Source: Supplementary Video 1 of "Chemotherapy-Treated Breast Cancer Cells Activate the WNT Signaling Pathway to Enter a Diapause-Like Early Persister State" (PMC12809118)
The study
The authors treat triple-negative breast cancer cells with docetaxel or carboplatin and ask how WNT pathway activity relates to the cells that survive. They follow a WNT reporter in single cells by live imaging.

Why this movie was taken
It is one of two movies of the untreated condition, for comparison with drug-treated cultures. The cells are MDA-MB-231-TGP, a human line stably carrying TOP-GFP (7xTcf-eGFP): green reports WNT/β-catenin transcriptional activity. The grey image is transmitted light and shows all cells. No drug is present. The printed clock runs from 0 to 2 days in the frames supplied; the paper says cells were tracked every 2 h for 60 h. Scale bar 400 µm; the printed field is 1.75 x 1.29 mm. The microscope and the exact interval between movie frames are not stated.

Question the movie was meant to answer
In untreated culture, which cells show the reporter signal, and does the signal in each cell stay, appear, change or disappear over time?

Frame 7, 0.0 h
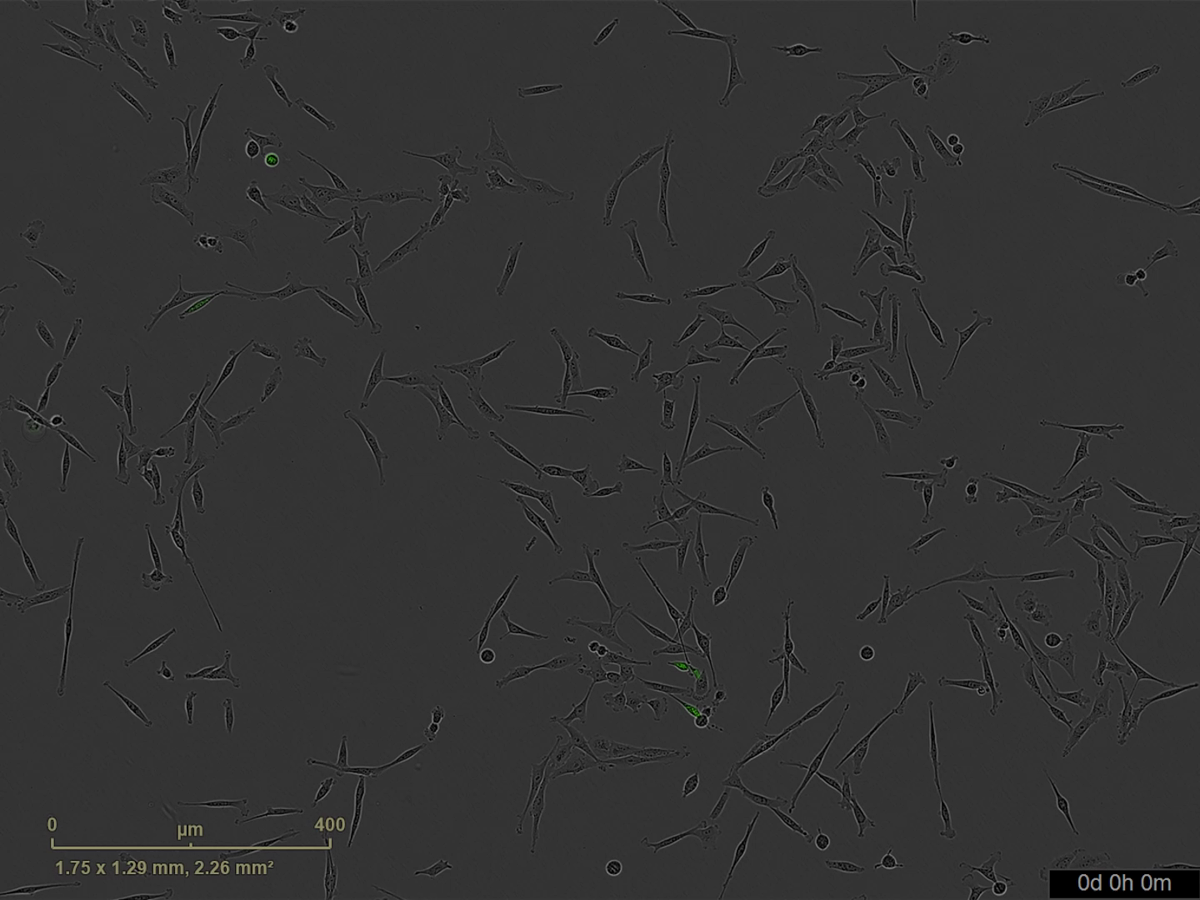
These are MDA-MB-231 cells, a mesenchymal-like triple-negative breast cancer line, growing without drug. In the canonical pathway, WNT binding Frizzled and LRP5/6 stops the destruction complex from degrading β-catenin, which then enters the nucleus and joins TCF/LEF at target genes. Here seven TCF sites also drive eGFP, so a cell's fluorescence reports that transcription with a lag: GFP must be made and mature, and a stable GFP would outlast the signal that induced it. Following single cells will ask whether activity is a fixed trait of a few cells or a state that cells enter and leave.

At the start the culture is subconfluent, with cells spread as spindles with long protrusions, as expected of motile cells with weak cell–cell adhesion, and open substrate left to colonise. Scattered round, refractile cells and tight round doublets are probably in or just out of mitosis, though some could be dying or poorly attached. Only about five of a few hundred cells show TOP-GFP: one round, a spindle cell near it, two close neighbours in the lower-central cluster, perhaps sisters, and a faint one toward the left edge. Most cells sharing the same medium are below detection, so baseline activity is rare and heterogeneous; weak signalling could still go unseen.

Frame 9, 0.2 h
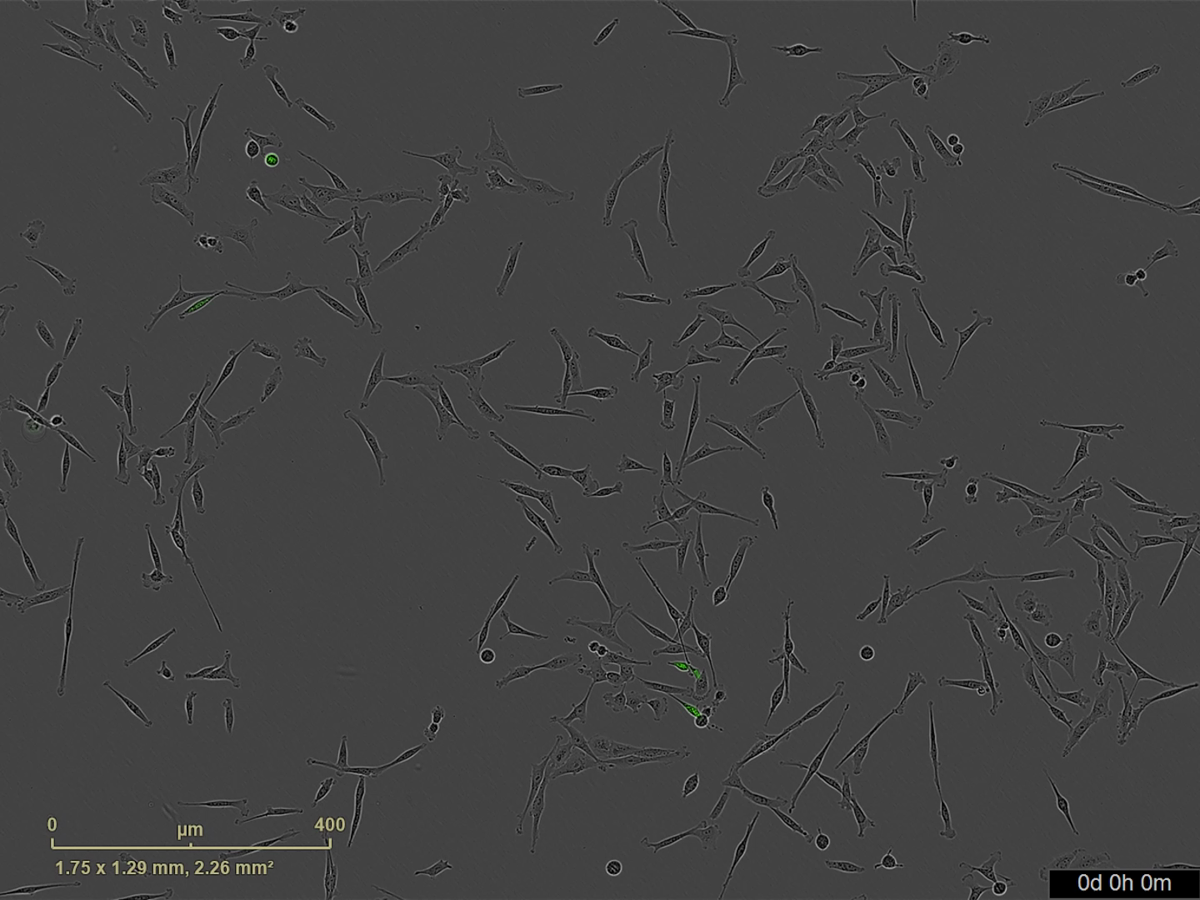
The culture has not visibly changed, and the printed clock still reads zero, so this is effectively the same moment; the lighter picture reflects overall display brightness, not signalling. Even the protrusion tips, which in motile cells like these usually remodel within minutes, are in the same positions, and the round cells and doublets have not progressed. The same few cells show TOP-GFP, and this says nothing yet about whether their WNT/β-catenin activity is stable.

One earlier call needs caution: the faint cell toward the left edge is a rounded, haloed body beside an attached spindle cell, with weak, patchy signal. It may be a loosely attached or dying cell lying out of focus, and its signal could be residual GFP or autofluorescence rather than ongoing TCF-driven transcription. The secure count of reporter-positive cells is therefore about four.

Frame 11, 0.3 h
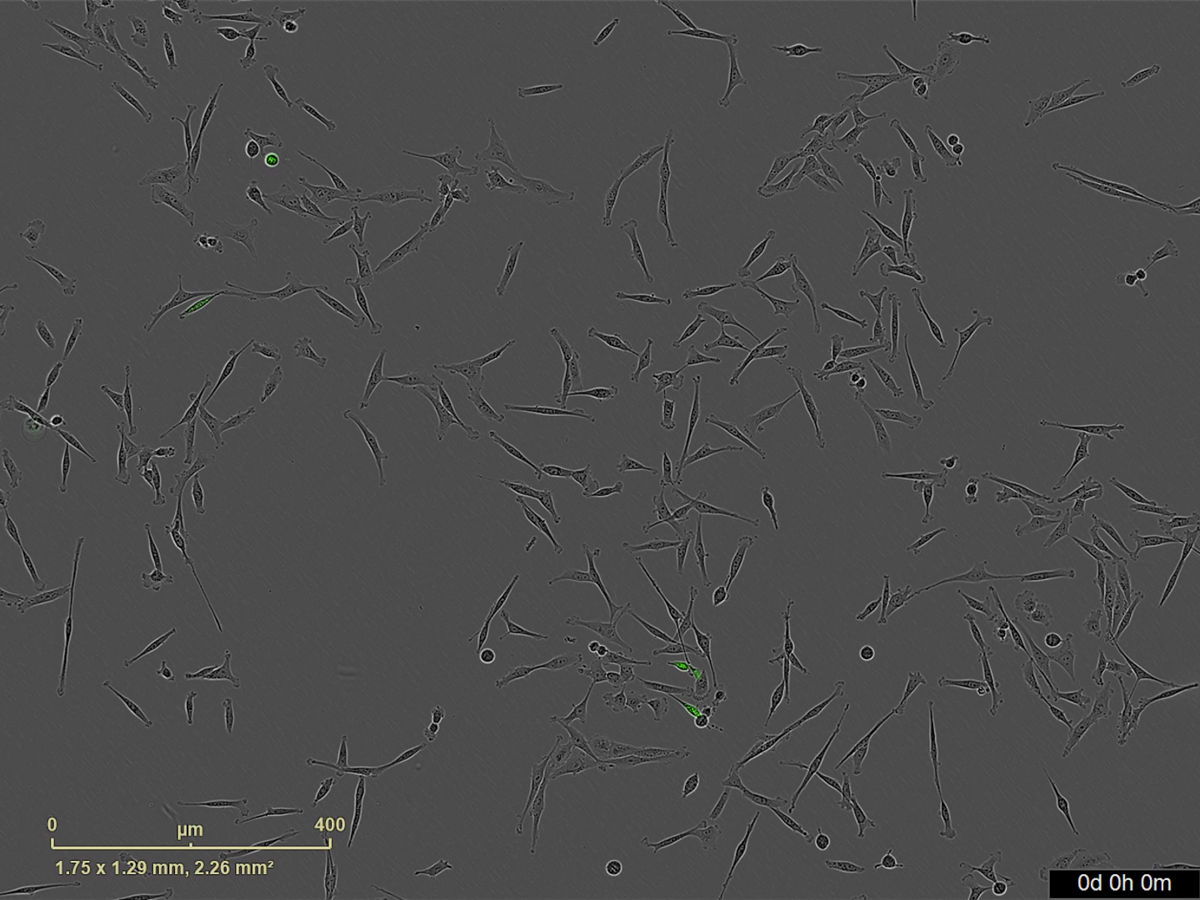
The cells have not visibly changed: every spindle body, long trailing process and round doublet matches the previous frame, and the clock still reads zero. This is almost certainly the same exposure, shown again as the picture fades in, so the stillness says nothing about how motile the cells are or whether the round ones are dividing.

The same four cells clearly carry TOP-GFP, and the haloed body near the left edge keeps its weak, patchy signal. That cannot yet be read as stable WNT/β-catenin activity, because no biological time has passed in which TCF-driven transcription could rise or existing GFP could decay. The overall brightening of the picture is likewise not reporter induction. The starting state therefore stands: a rare reporter-positive minority among many cells below detection.

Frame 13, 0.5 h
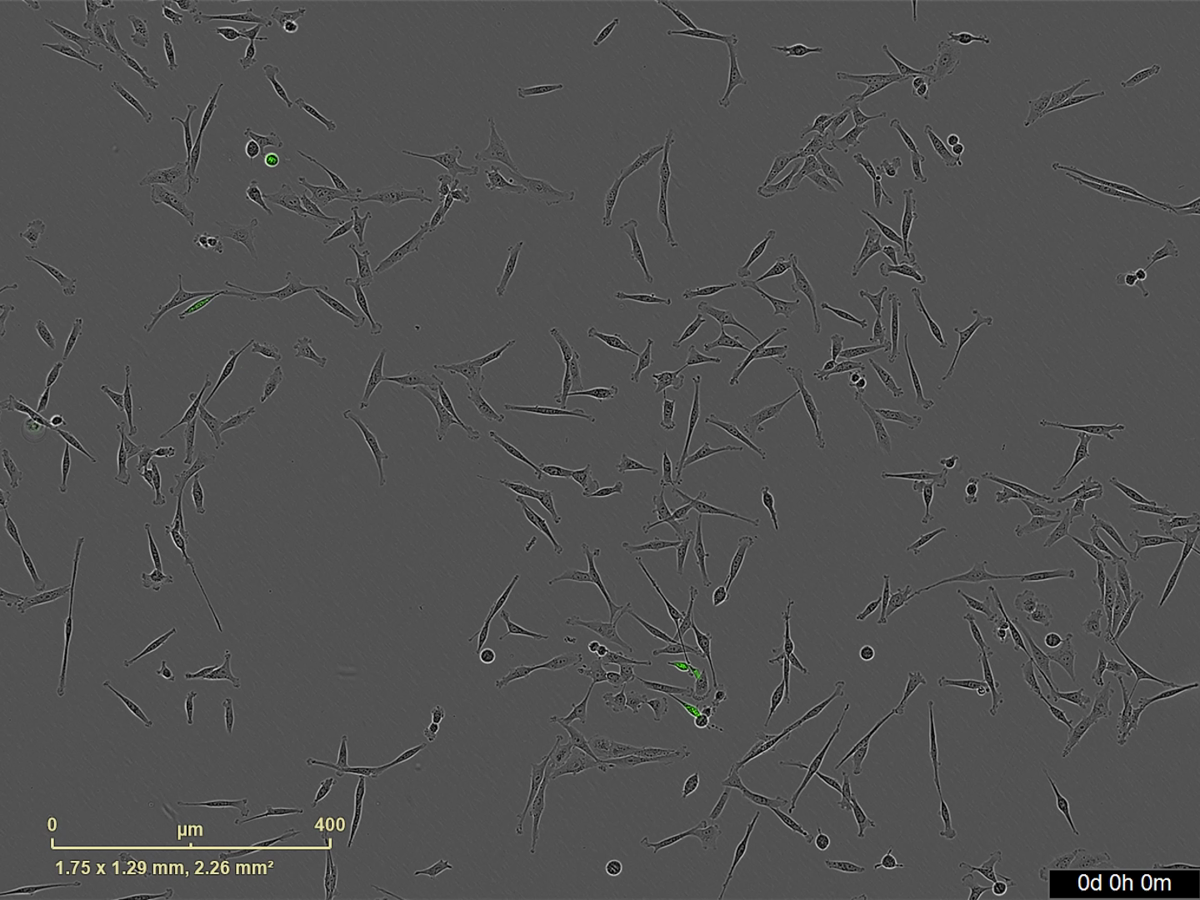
The culture has still not moved on: the printed clock reads zero, and even the thin trailing processes and the round doublets, which would change shape if the cells were migrating or finishing division, are exactly as before. This is almost certainly the same exposure held on screen, so it cannot show whether TOP-GFP is stable in any cell.

The same four cells clearly carry the reporter, with the weak signal in the haloed body near the left edge still doubtful. In the lower-central cluster, the two positive cells lie close to spindle and round cells with no detectable GFP. Sharing a local environment is therefore not enough to put every neighbour in the reporter-on state. Cells may differ in receptor levels, β-catenin turnover or recent signalling history, or in how well the reporter is expressed; a single time point cannot separate these.

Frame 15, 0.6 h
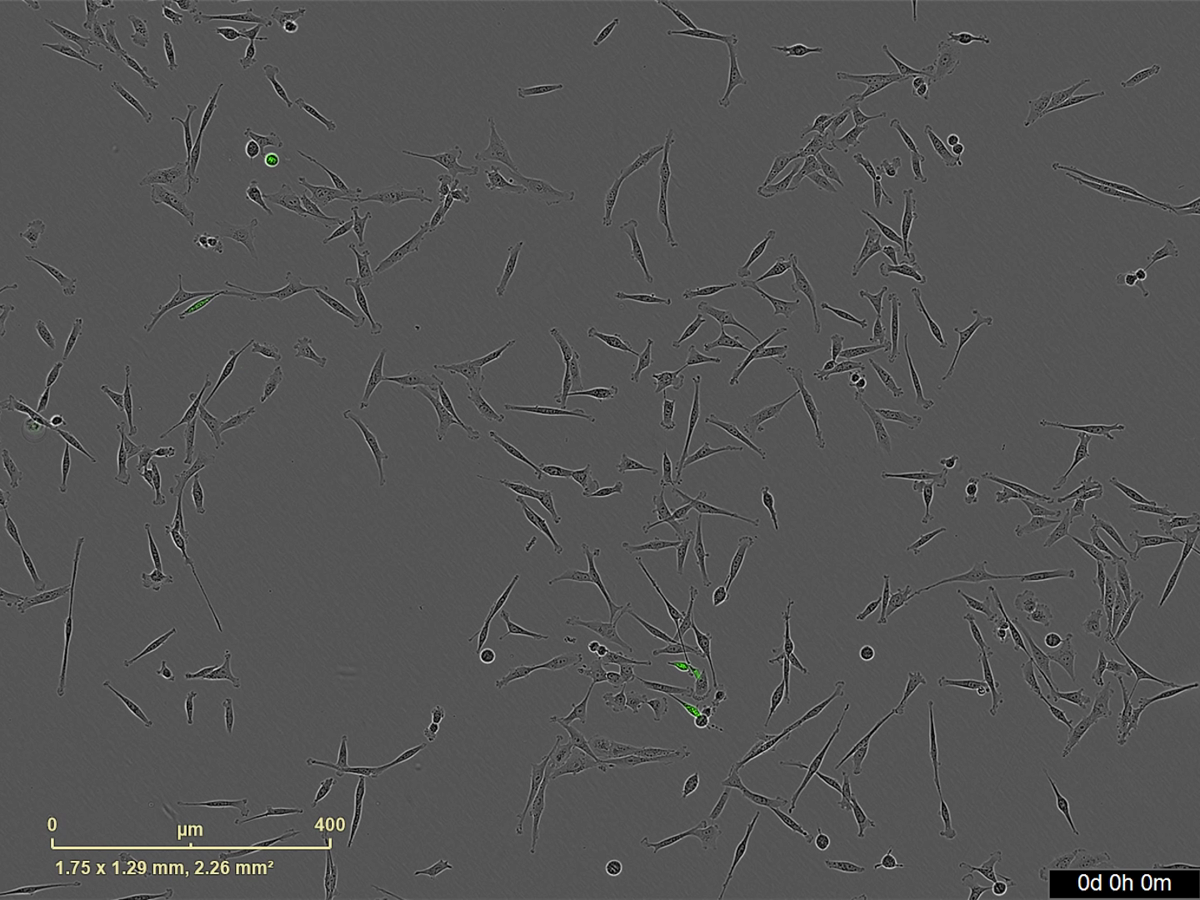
The culture is unchanged: the clock still reads zero, and every spindle body, protrusion tip and round cell is where it was, so this is again the starting exposure. No time has passed in which cells could migrate or divide, or in which TOP-GFP could build up or decay, so the stability of WNT/β-catenin activity remains untested.

The same four cells clearly carry the reporter. To the right of the positive cluster, dozens of cells in different states, including elongated spindles, flattened cells with ruffled edges and smooth round cells that are probably mitotic, show no detectable TOP-GFP. Conversely, the positive cells include both a round one and spread ones. Neither shape nor apparent cell-cycle stage therefore predicts the reporter state at this moment, although four positive cells are too few to rule out a weak link.

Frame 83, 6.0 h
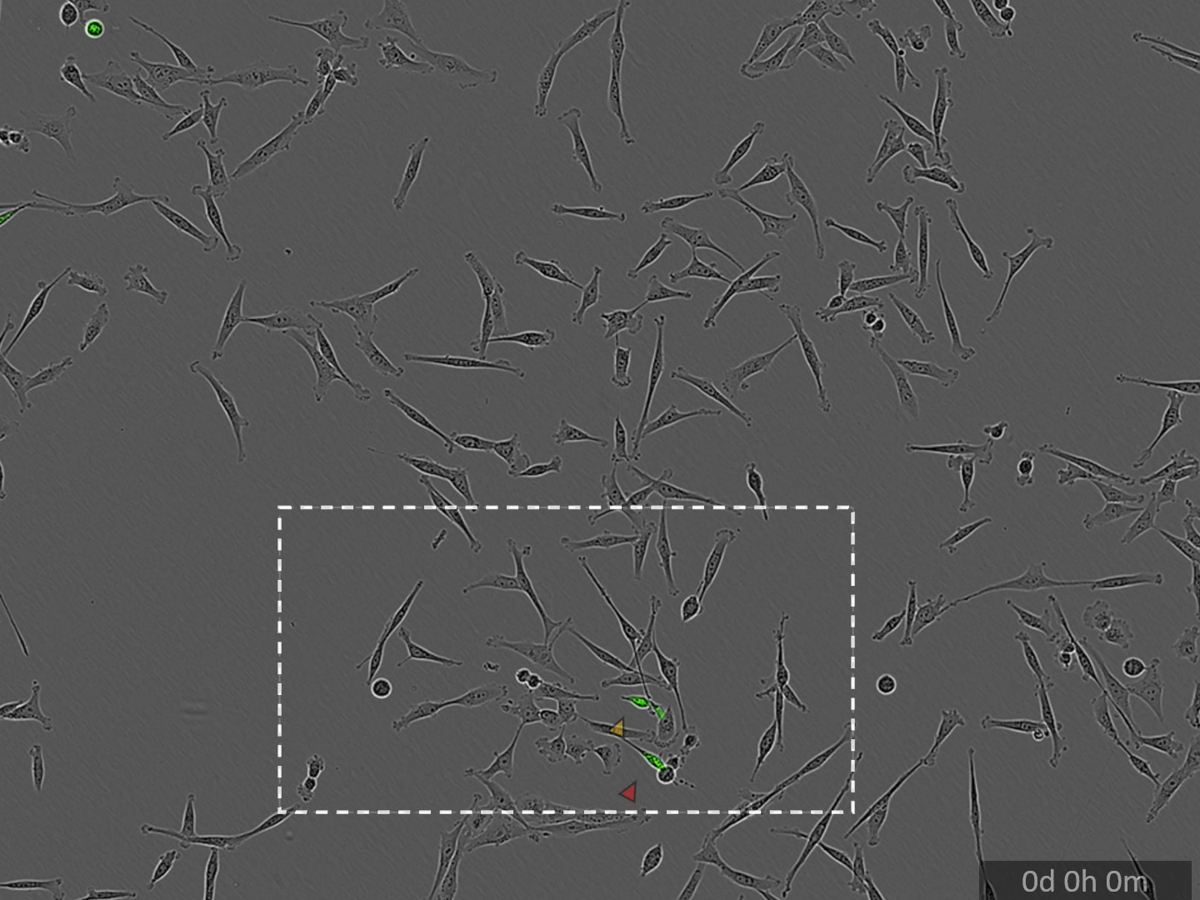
The culture has still spent no biological time: the printed clock reads zero and the cells keep the same shapes and contacts as the view enlarges around the lower-central cluster. The cells' larger appearance is therefore magnification, not growth or spreading, and the persistence of TOP-GFP remains untested.

The closer view refines the starting state. The lower reporter-positive cell is a spindle lying against a round, refractile cell with little or no detectable GFP. Cytoplasmic GFP is normally shared between daughters at division, so these two are probably not newly separated sisters, only neighbours in different reporter states. The upper signal has two parts, a bright elongated body and a smaller, fainter patch beside it. It could be one cell with an extension or two touching cells, so my earlier count of four should be read as four or five. The authors' arrowheads begin to mark this cluster for tracking, but which cells they designate is not yet clear.

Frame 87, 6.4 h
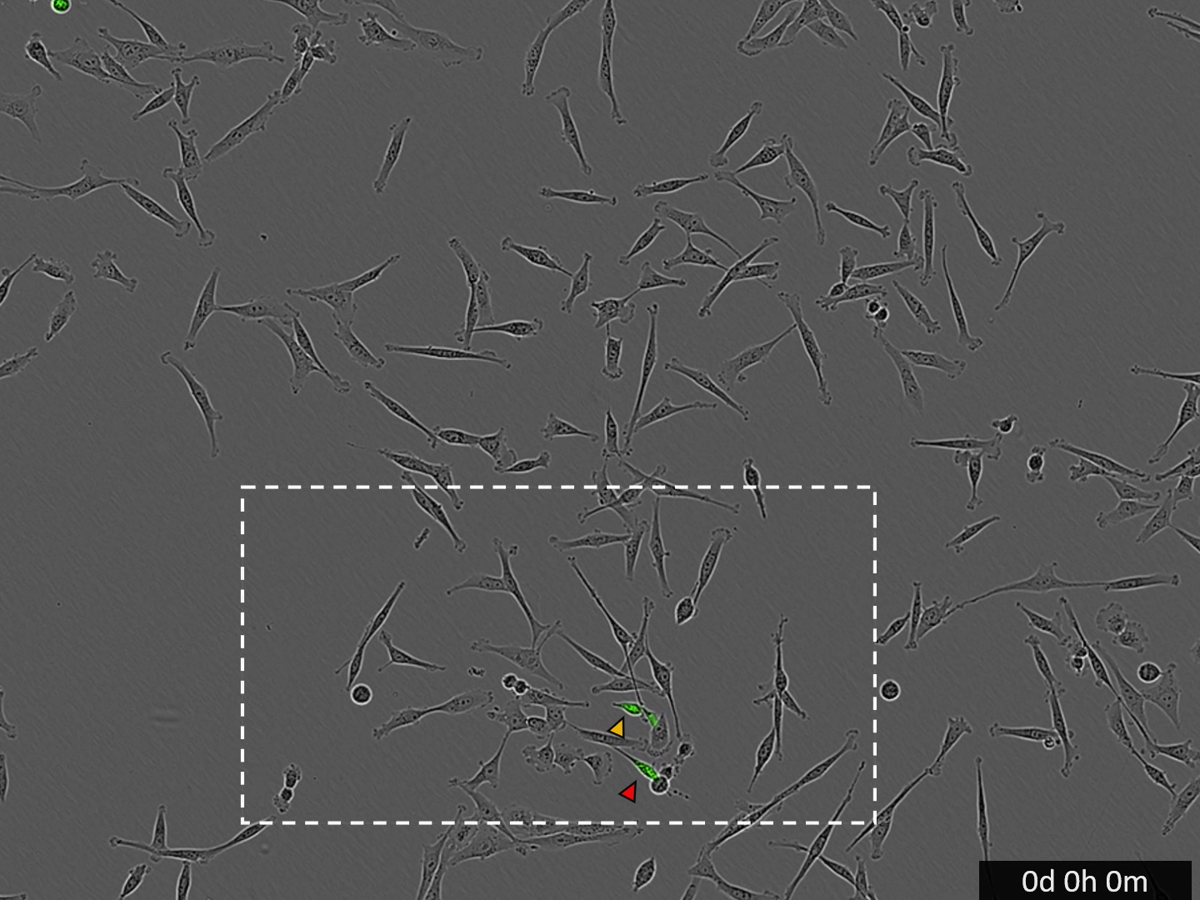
The culture has still spent no biological time: the clock reads zero, and the spindle cells, round doublets and contacts keep their arrangement as the view continues to close in. The reporter-positive spindle and the doubtful signal toward the left edge are lost only because they have left the view, not because TOP-GFP decayed.

The authors' now-solid arrowheads appear to pick out two reporter-positive cells: the upper elongated one, and the lower spindle against the round, refractile cell. The fainter upper patch lies at one end of a flattened, mostly unlabelled cell but continues the long axis of the bright body, with a neighbour's thin process crossing between them. One spindle interrupted by that process is therefore as likely as two touching cells. Because the marked cells share a neighbourhood, different later histories would suggest cell-intrinsic or very local control of β-catenin/TCF activity, but nothing yet shows how either behaves.

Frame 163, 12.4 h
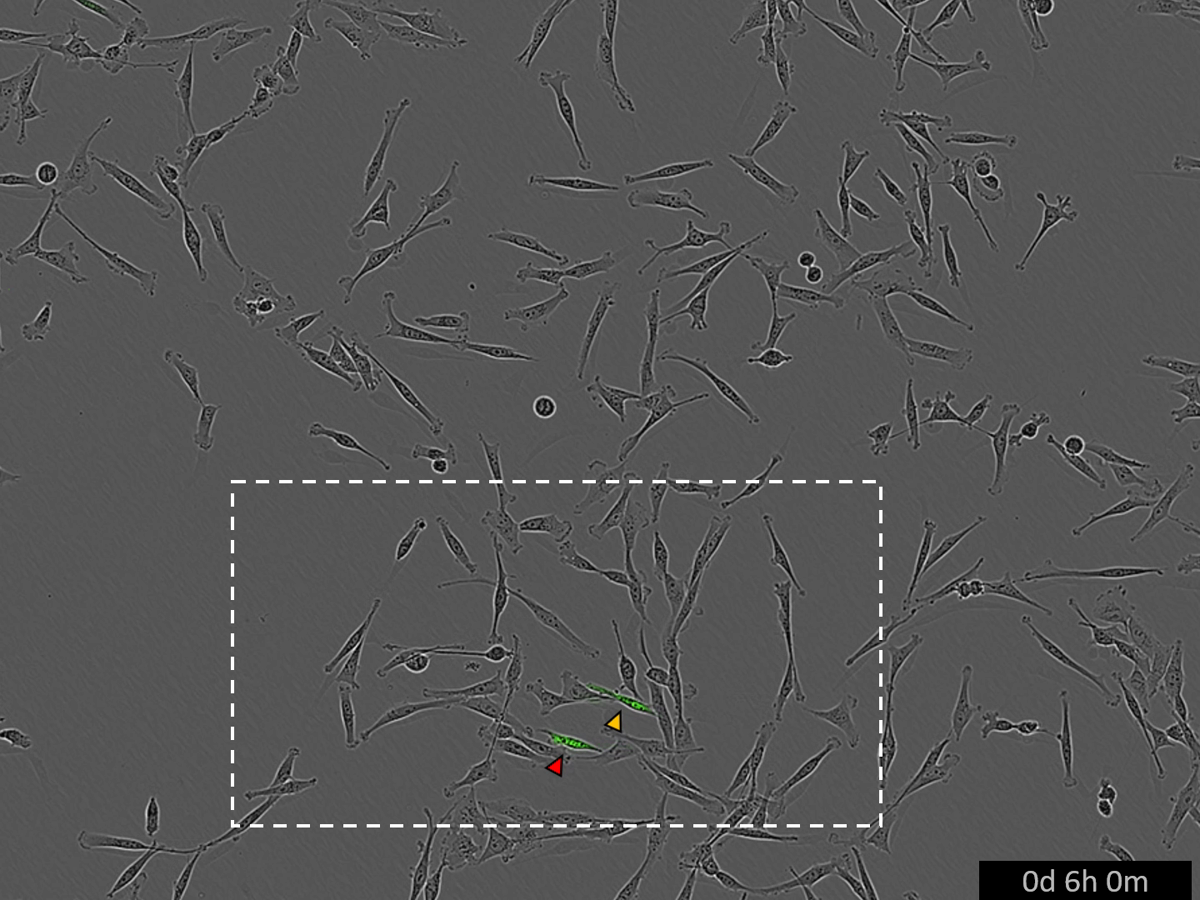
Six hours have now passed, and both marked cells keep TOP-GFP while moving and remodelling their shape. The red-marked spindle leaves the round cell it touched, is compact at 2 h, then is a spindle again at 4 h and by 6 h lies about 80 µm away, more than a cell length. Its reporter state thus outlasts that contact. The yellow-marked cell stays nearby and lengthens, from a spindle of about 45 µm at 2 h to a thin one of about 80 µm at 6 h. At 2 h it is a single spindle whose total signal matches that of the earlier body and patch together, so those two parts were probably one cell.

Persistence does not yet prove continuing β-catenin/TCF transcription, because unmodified eGFP is a stable protein (PMC545601). No neighbour has clearly switched on; a flattened cell just outside the boxed area shows weak signal at 4 h only.

Elsewhere, several round cells have spread while others have newly rounded up, consistent with ongoing division in untreated culture. The round reporter-positive cell at the upper edge is probably the positive spindle now lying there, though its path is only partly in view.

